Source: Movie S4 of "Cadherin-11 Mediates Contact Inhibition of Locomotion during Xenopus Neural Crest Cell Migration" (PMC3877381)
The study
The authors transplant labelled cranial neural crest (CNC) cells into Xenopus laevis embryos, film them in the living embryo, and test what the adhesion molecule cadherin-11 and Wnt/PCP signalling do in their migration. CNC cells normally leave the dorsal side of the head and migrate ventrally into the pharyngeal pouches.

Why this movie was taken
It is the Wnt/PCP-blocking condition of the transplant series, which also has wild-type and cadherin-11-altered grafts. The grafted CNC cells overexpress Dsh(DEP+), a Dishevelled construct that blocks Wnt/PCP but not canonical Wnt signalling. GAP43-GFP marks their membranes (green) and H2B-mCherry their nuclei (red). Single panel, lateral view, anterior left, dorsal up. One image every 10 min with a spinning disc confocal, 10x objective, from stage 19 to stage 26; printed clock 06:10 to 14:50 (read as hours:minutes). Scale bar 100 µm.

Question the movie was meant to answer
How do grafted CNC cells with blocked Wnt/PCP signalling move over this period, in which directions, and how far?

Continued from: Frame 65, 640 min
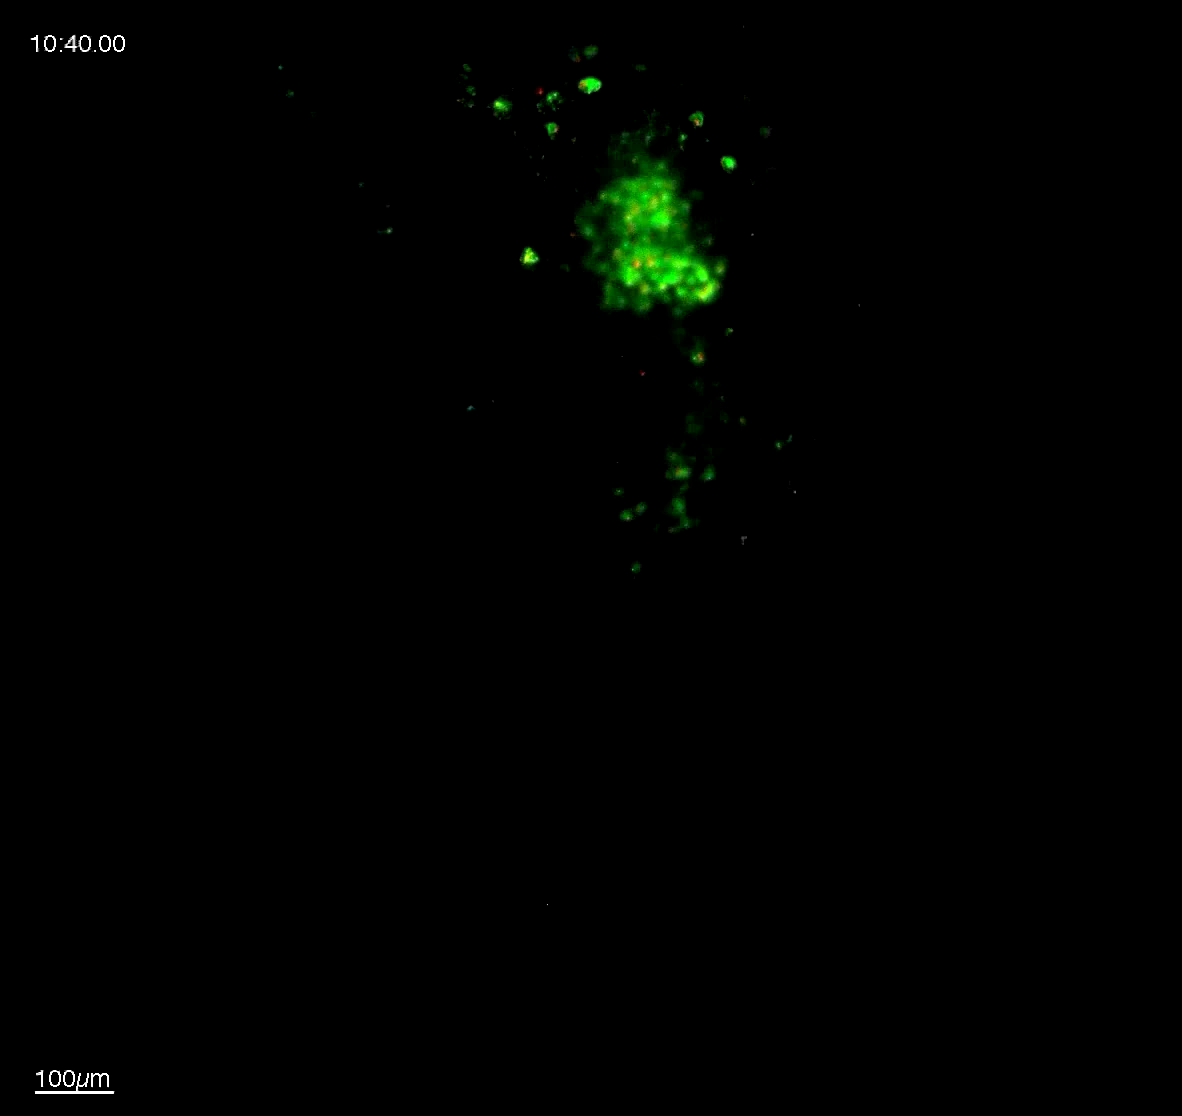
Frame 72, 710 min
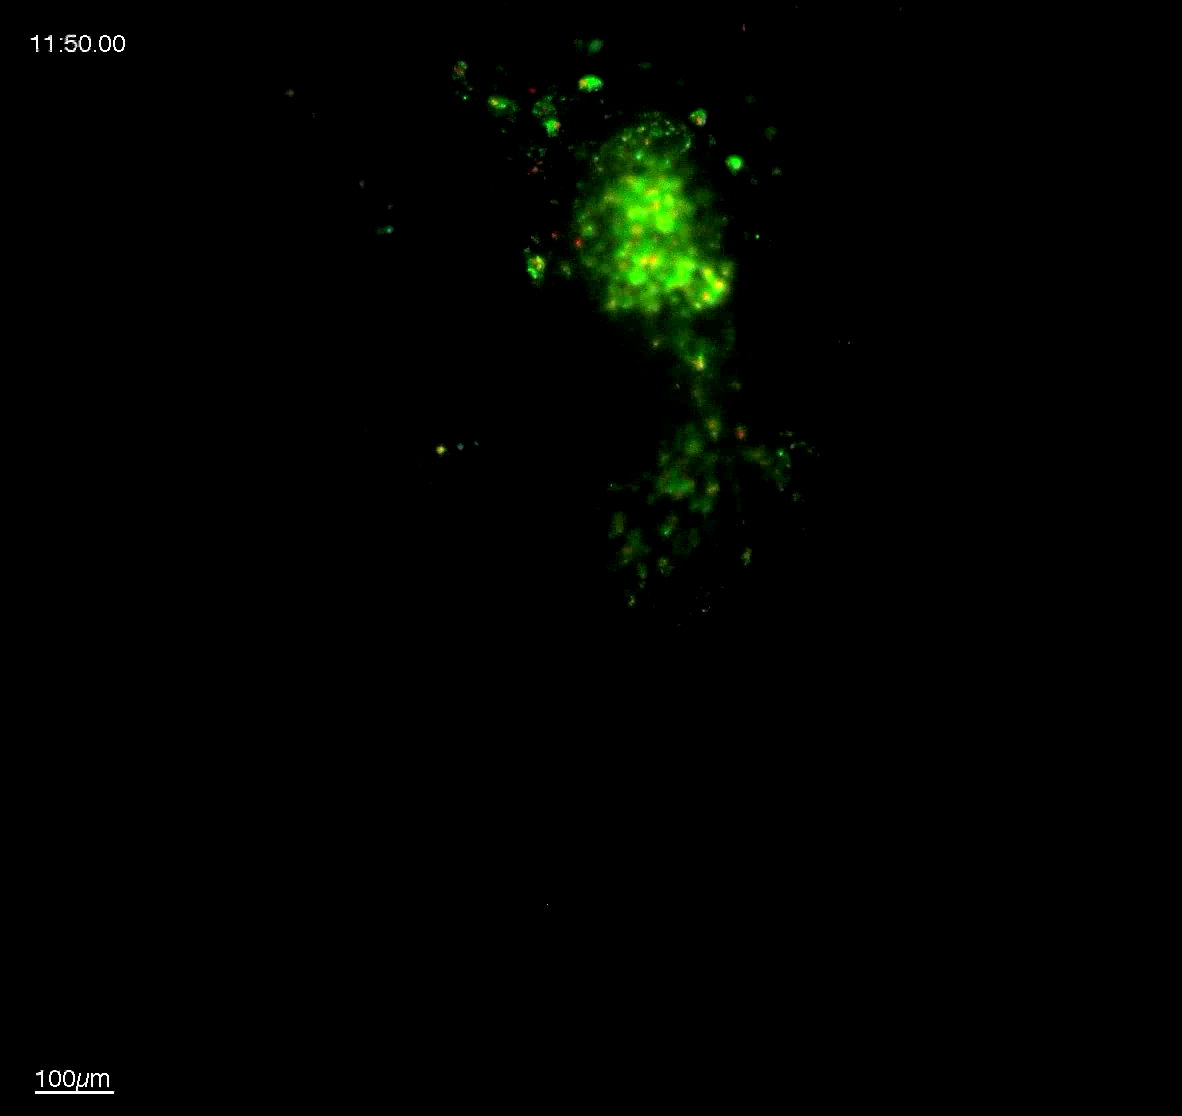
The emigrants keep creeping ventrally while most of the Dsh(DEP+) graft stays put. The graft's ventral edge and nearby stray bodies barely shift, so host movement explains little of this. Just behind the front, the anterior cell group advances about 40 µm over the 70 minutes, roughly 0.5 µm/min. A group in the middle of the fan gains 15–20 µm, and an H2B-mCherry-marked cell posterior to it about 15 µm, mostly after 680 min; the cell just below the graft gains under 10 µm. The foremost small cell does not join in: it stays within about 5 µm until it fades after 690 min. A separate small bright body, faint from 680 min, then marks the front about 40 µm farther ventral. Because both are present at 690 min, that step is not one cell's travel.

From 680 min the paired cells become a looser group, and by 710 min donor cells form a ventral fan with a posterior side branch. Much of the apparent filling, including the denser trail to the graft, appears in the last brighter frame, probably again revealing dim or deeper cells. Separation and slow ventral travel thus persist, perhaps through residual PCP activity or other guidance cues.

The stray body anterior to the graft has become patchy, with scattered puncta, probably a donor cell fragmenting, though changed focus could contribute.

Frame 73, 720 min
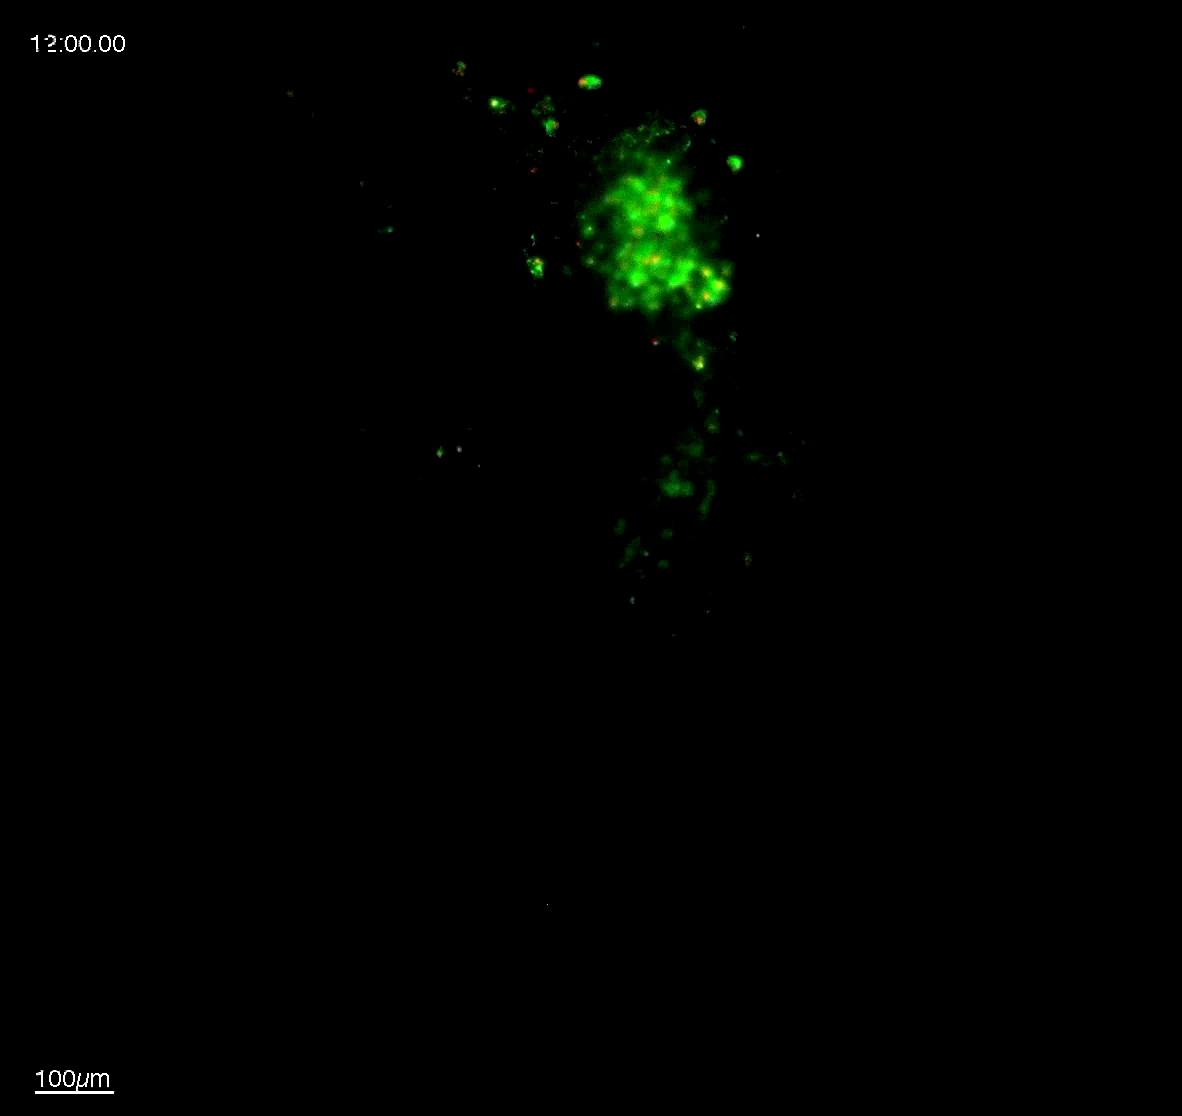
The emigrants make no measurable headway in these 10 minutes, and the Dsh(DEP+) graft remains compact. The cell just below the graft, the broad cell cluster in the middle of the fan and the small bright body at the front all stay within about 5 µm of their earlier places. The host is also nearly still, so no drift is hiding migration. At the slow pace seen before, little movement is expected in one interval, so this does not establish a lasting stop.

The dense trail and posterior side branch thin to scattered cells, and H2B-mCherry nuclei dim across the fan. Unlike at 640 min, when the stray bodies near the surface brightened as the trail faded, signal now falls in the fan, the graft and most stray bodies alike. Cells have therefore probably dropped below detection rather than retreated or died. The cells still visible stand apart, including a narrow dorsoventral profile about 40–50 µm long at the fan's posterior side, either one stretched cell or two in line. This supports real separation among emigrants, although the fan's full cell number remains uncertain.

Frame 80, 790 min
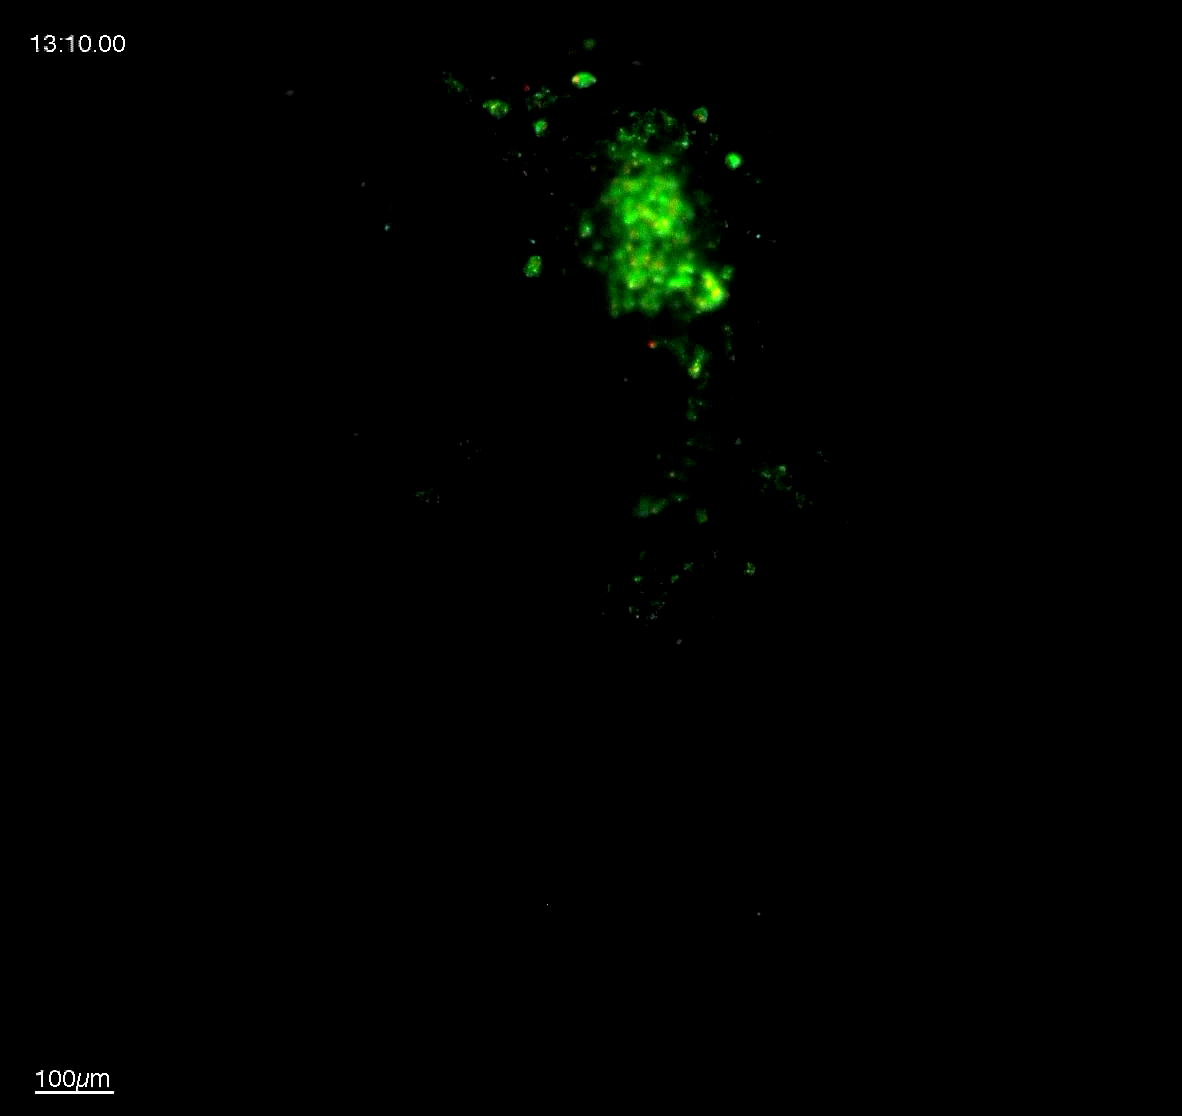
The Dsh(DEP+) emigrants keep creeping, anteriorly as well as ventrally, while the main graft remains a compact mass. The mid-fan cluster moves roughly 25 µm ventrally and 35 µm anteriorly, in small steps spread across the interval, if it is the same group throughout. The graft is nearly still, but stray bodies anterior to it drift up to about 15 µm anteriorly, so part of the cluster's anterior shift may be passive; its ventral shift is not shared. Nearer the graft, cells gain only about 10–15 µm, and the foremost cell or its remnants advance about 10 µm at most. Travel thus remains uneven and intermittent, as expected if cells rarely sustain polarity, although crowding or local tissue barriers could also slow them.

The cell just below the graft elongates ventrally yet barely leaves, so it can change shape without much travel. From 760 min the fan's front and posterior branch look increasingly punctate. Some emigrants may be fragmenting, but a sharper, shallower focus could instead expose surface debris. The patchy stray body anterior to the graft is now a compact oval, weakening the earlier suggestion that it was fragmenting.

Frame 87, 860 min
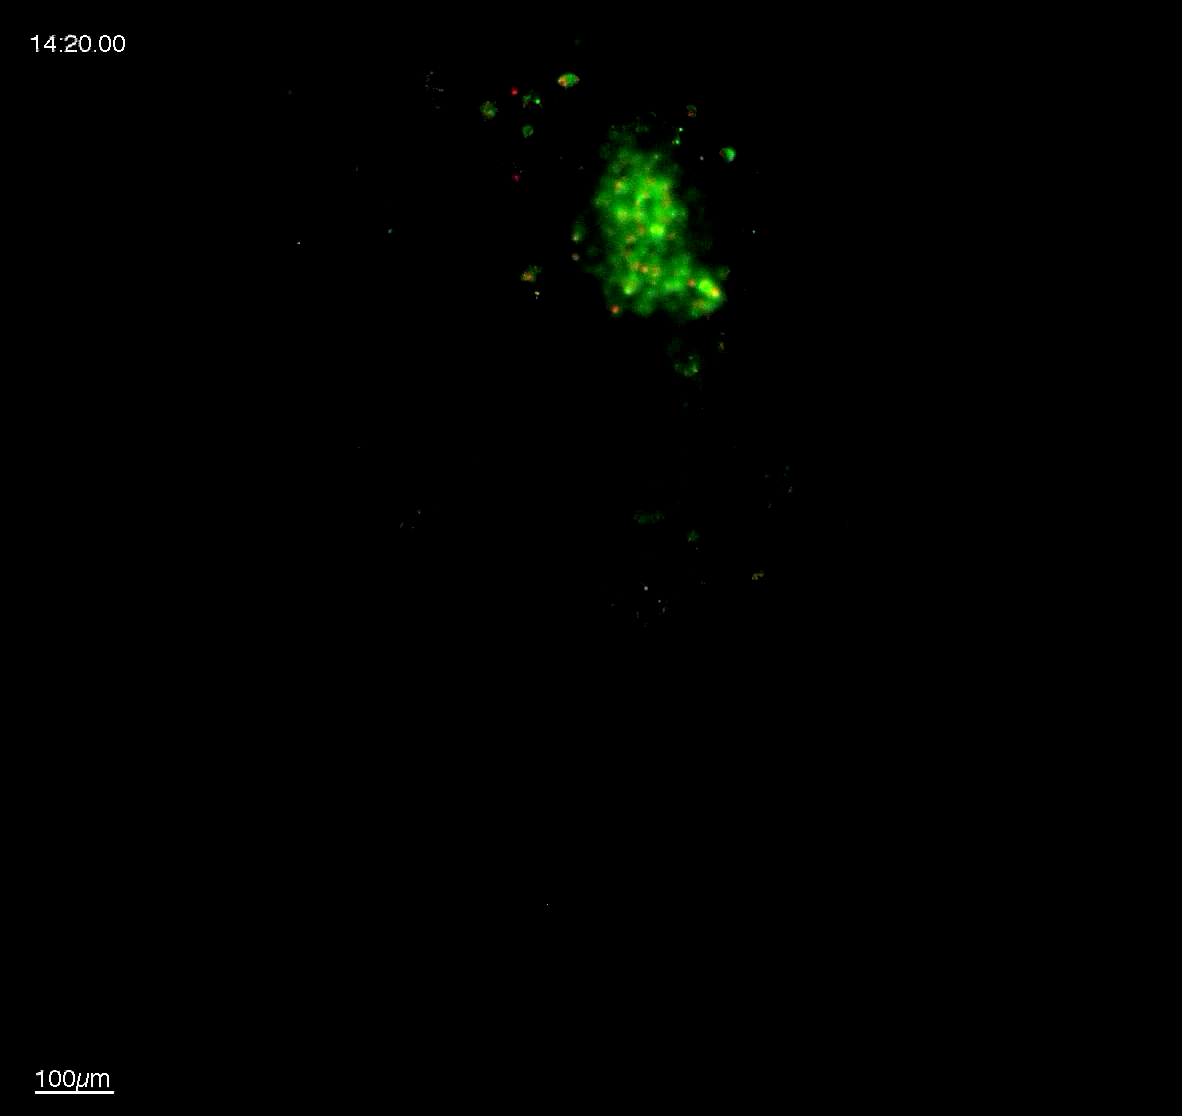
The Dsh(DEP+) graft still does not disperse, and the emigrants gain little ground. Its ventral edge and posterior bulge hold position, while the mid-fan cluster moves about 15 µm ventrally in 70 minutes and its posterior neighbour about 25 µm. Even this may be partly passive: several stray bodies anterior to the graft shift 15–20 µm anteriorly, while faint puncta behind the fan appear to shift posteriorly and ventrally, as if growing host tissue were spreading beneath them. The cell just below the graft again fails to leave.

The trail between that cell and the fan fades early. The fan partly reappears at 850 min, then nearly vanishes, so focus or signal explains some of the loss, though emigrant death remains possible.

The oval body anterior to the graft shrinks and breaks into pieces from 840 min, supporting the original fragmentation reading that the last note weakened. Compact H2B-mCherry spots outside the graft, with little surrounding GAP43-GFP, may be condensed nuclei of dying cells. H2B-mCherry nuclei also stand out more clearly inside the graft, but the cells there remain together.

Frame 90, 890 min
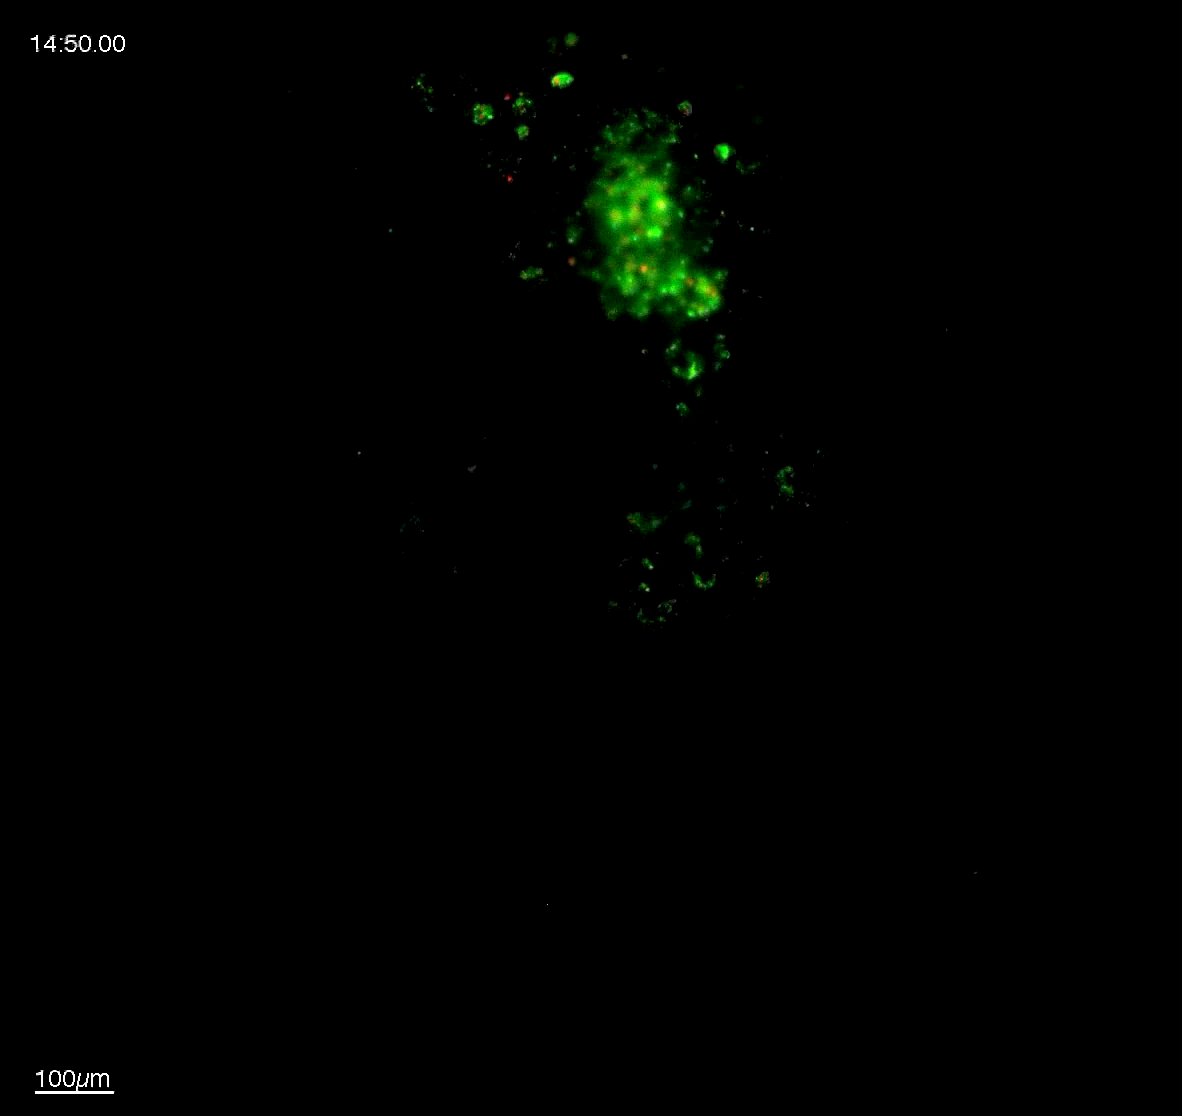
The Dsh(DEP+) system ends the movie divided: most grafted cells remain in a compact mass, while a sparse minority stays ventrally displaced without clearly advancing. The graft's ventral edge and posterior bulge hold. Mid-fan emigrants shift only 5–10 µm, about as much as the stray bodies, which drift some 7 µm anteriorly, so no active travel can be claimed.

The fan cells return gradually from 870 min at nearly their earlier positions, as do dim cells along the graft's dorsal rim. Focus or signal loss therefore explains most of the fading at 860 min, weakening the suggestion of widespread emigrant death. Many emigrants appear as ragged arcs of GAP43-GFP puncta with few H2B-mCherry nuclei; optical sectioning could produce this, but some may be unhealthy or fragmenting.

The foremost traces lie roughly 350–400 µm beyond the graft, still ventral. Blocking PCP thus leaves limited directed migration, perhaps through incomplete inhibition or other guidance cues. The wild-type graft of the same series sends dense streams ventrally within a few hours and ends with several crowded ventral groups, while also keeping a dense dorsal mass. It is therefore the sparse, thin outflow here, rather than the retained mass alone, that fits a need for PCP in dispersal; with one graft of each kind, this remains a comparison, not proof.

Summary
Cranial neural crest normally disperses ventrally, and in other Xenopus work Wnt/PCP is needed for contact inhibition of locomotion and directional migration [PMC4683079]. Here most Dsh(DEP+) cells stayed in a compact mass from 370 to 890 min, with no broad ventral stream. A minority already lay posterior and ventral to the graft at 370 min. They advanced ventrally and anteriorly by 440 min, stalled around 500 min, then loosened and crept on by 600–630 min, some with H2B-mCherry nuclei. Slow, intermittent progress followed to about 790 min, ending as sparse cells with no clear advance by 890 min. The large shared dorsal shift at 540–560 min was probably embryo movement. Several apparent gains and losses of cells (630–640, 710–720, 860–890 min) were mostly focus or signal changes, so emigrant number is uncertain. The wild-type graft of the same series formed two dense streams by 140 min and several crowded ventral groups later. Some retained PCP activity, or other guidance cues, could explain the directed movement that remains here.

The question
Most cells did not migrate away from the graft. The few emigrants moved mainly ventrally, with an anterior component and a small posterior branch (clearest at 710–720 min, still present at 890). Their front lay about 155–160 µm beyond the graft's ventral edge at 370 min, 275 µm at 540, 325 µm at 640, 360 µm at 720 and 385 µm at 890, a net gain of roughly 225 µm, most of it by 640 min. This follows the front, not one tracked cell, and overstates travel: the step between 640 and 720 min came from a new small body appearing ahead of a foremost cell that had stayed still. Followed as a group, the mid-fan cells moved only about 60 µm ventrally and 50 µm anteriorly from 640 to 890 min, about 0.3 µm/min, and up to a third or so of the anterior part was shared drift. Host growth or turning contributes throughout. Compared with the wild-type graft, the clearest defect is the missing broad streams; the wild type also keeps a dense dorsal mass, so a retained mass alone is not the defect. One graft of each kind cannot settle cause.

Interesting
1. The graft divides into retained and emigrating cells. Emigrants may carry less Dsh(DEP+), or have started at a freer edge. The split is clear; its cause is a guess. Dsh(DEP+) explants in the same study are not immobile: against a wild-type explant their overlap rises from about 20% to 45% of the smaller explant's area over roughly six hours, against 5% to 12% over five hours for two wild-type explants. Poor recognition of contacts therefore explains weak dispersal better than loss of motility. Tagging Dsh(DEP+) and measuring its level in each cell against displacement would test the split.

2. The retained mass lengthens dorsoventrally. Its full outline, with the dim dorsal rim, grows from roughly 180 µm at 370 min to 260–270 µm at 890, and its bright core from about 160 to 210 µm, without narrowing. Cells could be rearranging without leaving, or host tissue could be stretching them. The core's growth does not rest on the focus-dependent rim, so I am fairly sure of the lengthening, not of its cause. Tracking nuclei in 3D alongside labelled host tissue would test it.

3. Late emigrants, and the cell just below the graft, show ragged arcs of GAP43-GFP puncta at 890 min, and the body anterior to the graft breaks up from 840 min. Poorly dispersing or isolated crest cells may be dying, though optical sectioning could mimic this. The wild-type graft also has stray round bodies and puncta near the surface, so such debris is not specific to the PCP block. My confidence is low for the emigrants and moderate for the anterior body. A live caspase reporter or TUNEL staining, compared with wild-type grafts, would tell.

